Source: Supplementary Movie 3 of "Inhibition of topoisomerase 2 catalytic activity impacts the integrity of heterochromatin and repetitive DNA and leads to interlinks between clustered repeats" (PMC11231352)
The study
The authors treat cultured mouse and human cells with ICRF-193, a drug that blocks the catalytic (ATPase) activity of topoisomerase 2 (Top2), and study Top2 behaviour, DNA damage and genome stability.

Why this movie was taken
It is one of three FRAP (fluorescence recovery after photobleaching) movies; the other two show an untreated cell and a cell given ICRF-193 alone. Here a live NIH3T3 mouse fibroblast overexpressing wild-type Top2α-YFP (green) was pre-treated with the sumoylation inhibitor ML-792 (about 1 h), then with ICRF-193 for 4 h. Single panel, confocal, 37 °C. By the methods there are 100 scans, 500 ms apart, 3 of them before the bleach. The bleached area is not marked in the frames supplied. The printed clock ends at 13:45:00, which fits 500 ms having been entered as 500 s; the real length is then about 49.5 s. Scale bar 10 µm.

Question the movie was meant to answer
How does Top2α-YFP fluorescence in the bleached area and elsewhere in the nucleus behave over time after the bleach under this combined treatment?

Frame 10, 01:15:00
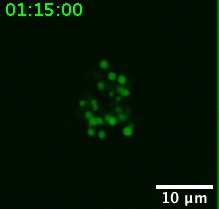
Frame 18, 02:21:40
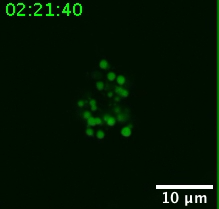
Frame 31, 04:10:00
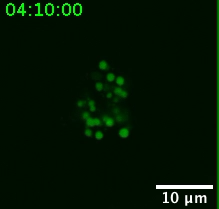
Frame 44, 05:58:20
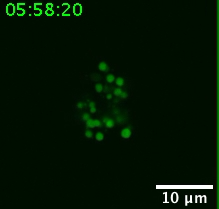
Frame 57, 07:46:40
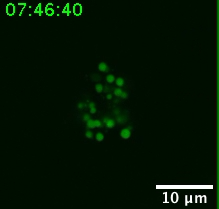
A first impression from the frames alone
A wholly bleached Top2α-YFP focus stays dark for about 48 s beside bright foci. Seen: the oval focus is among the brightest at frame 3, is a faint haze at frame 6 and is still a faint haze at frame 100. Foci 1-2 µm away stay bright and sharp. My notes put the corrected signal at 8% after the bleach and 15% at the end. Known: ICRF-193 holds Top2 as a closed clamp on DNA, and untreated Top2α exchanges within seconds in other work. Inference: most enzyme in this focus stays longer than the recording. The whole focus was bleached, so internal mixing cannot refill it and recovery must come from outside. The partial-focus bleaches in the companion movies test a partly different thing, so ranking the three treatments from these movies is unsafe.

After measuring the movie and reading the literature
Bleached Top2α focus barely refills under ICRF-193
In one mouse cell given a SUMO blocker and then ICRF-193, the one fully bleached cluster of Top2α regained only about a tenth of its lost light in 48 seconds, much less than in one untreated cell, as the authors already report.

Limits first. This is one bleached focus in one cell, with one cell in each companion movie. There is no repeat, no cell given ML-792 alone, and the authors' FRAP plots (Figs. S5c, S6g) could not be opened. The molecular cause is inferred.

Top2α gathers in heterochromatin foci of mouse nuclei, and ICRF-193 is thought to lock it there as a closed clamp. The movie asks whether blocking sumoylation frees it.

Seen. The oval focus falls from 126.7 to 22.0 grey levels between frames 3 and 4 (background 14) while distant foci keep their brightness. Corrected for drift and fading, it holds 7% at frame 4 and 15% at frame 100. It regains 8-10% of the lost light, then is flat. The reader's numbers are right. 'Dark' is relative: signal about doubles, and the haze is focus-shaped. The exact share depends on the reference focus chosen, from 5% to 24%.

Controls. One untreated focus regains 71-74% and one focus under ICRF-193 alone 19-22%. Those bleaches were partial, as the reader warned. Counting the whole focus, unbleached cap included, removes internal mixing from the measure, and light still enters from outside: 73% untreated and 22% under ICRF-193 alone. Even the extreme reference choices leave the untreated cell (61-94%) apart from both treated cells (5-24% and 9-46%), which overlap each other. So treated and untreated can be told apart in these three cells, but ML-792 plus ICRF-193 cannot be ranked against ICRF-193 alone. Evidence against a clean story: without fading correction the cap in the ICRF-alone focus fell slightly, and pixels near it recovered more than deep ones, so a little internal mixing or blur is possible.

Inferred. Most enzyme in this focus stays bound longer than 48 s. The small free pool probably slows refilling too. The nucleus is small (96 µm² against 249 and 340), and its health was not tested.

Already known. The paper reports that ICRF-193 drastically lowers Top2α mobility and that the SUMO inhibitor makes no difference, citing this movie, with at least 20 cells per condition by its Methods. Fig. 6b agrees. Related drug effects were published for TOP2B: recovery of about 90% falls to 20% at 30 s with ICRF-187 (also).

The observation is real and expected. What remains is a caution about mismatched bleach geometry.

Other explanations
1. Little free enzyme to refill from. For: nucleoplasm is 0.087 of focus brightness here against 0.17 (ICRF alone) and 0.29 (untreated); non-focus signal is 10% against 42% and 35%. Against: freely exchanging foci would supply it; a small free pool is expected if enzyme is trapped. Contributor 50%, sole cause 5%.
2. Sick or condensed nucleus. For: about 96 µm² against 249 and 340 µm², almost no diffuse signal. Against: foci round and sharp throughout; the authors' group result agrees. No viability marker, so untested. 10%.
3. Focus loss or drift. Against: the drop falls between frames 3 and 4 while neighbours stay sharp. Focal change does seem to affect other foci, whose end values scatter widely. 2% for the drop.
4. Display clipping or compression hiding refilling. Against: low for all settings tried. 3%; exact percentages remain soft.
5. The rise from 7% to 15% is YFP dark-state recovery instead of exchange. Time constant about 11 s cannot tell them apart. 25%.
6. ML-792 adds trapping beyond ICRF-193. Not testable with 1 cell each, ranges overlap; the paper says no difference. 5%.

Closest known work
Nearest: PMC11231352, the source (opened): same movie and same conclusion; S5c and S6g not seen. Nothing biological is left as new; only the note on bleach geometry remains.
PMC6037730 (opened at ICRF/FRAP passages): ICRF-187 reduces mobility of EGFP-Topo IIβ in HeLa nuclei, an insensitive mutant is unaffected; cites an earlier study of ICRF-187 reducing Topo IIα mobility. Differs: isoform, nucleoplasm bleached, no SUMO inhibitor.
PMC9712534 (opened at passages): TOP2B recovers about 90% by 30 s untreated, about 20% with ICRF-187. Differs: isoform, cell, site.
PMC8563764 (opened at passages): EGFP-TOP2A highly mobile in HeLa nucleoplasm and nucleolus; no ICRF match.
PMC7508362 (opened at passages): rat topo IIβ FRAP, t1/2 2.1 s untreated; ICRF-193 closed clamp.
PMC6429393 (opened at passages): SUMO2 fusion raises TOP2A mobility on mitotic chromatin; no ICRF match.
Two guessed ids could not be opened, so older Topo IIα FRAP work is known here only through citations.

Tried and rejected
A first bleach mask included part of the printed clock and gave a false, jumping curve of about 22% recovery; discarded and redone. The companion scale first used (4.3 px/µm) was wrong; 12 px/µm from the bar is used, so areas come from a check. My first statement that the cap 'does not lose signal' was too strong: it holds only after fading correction, and was replaced by the whole-focus total. Apparent recovery of clipped neighbours (0.88 to 0.94, 0.92 to 0.95, 0.92 to 0.87) was rejected because unbleached foci scatter from 0.80 to 1.18 at the end.

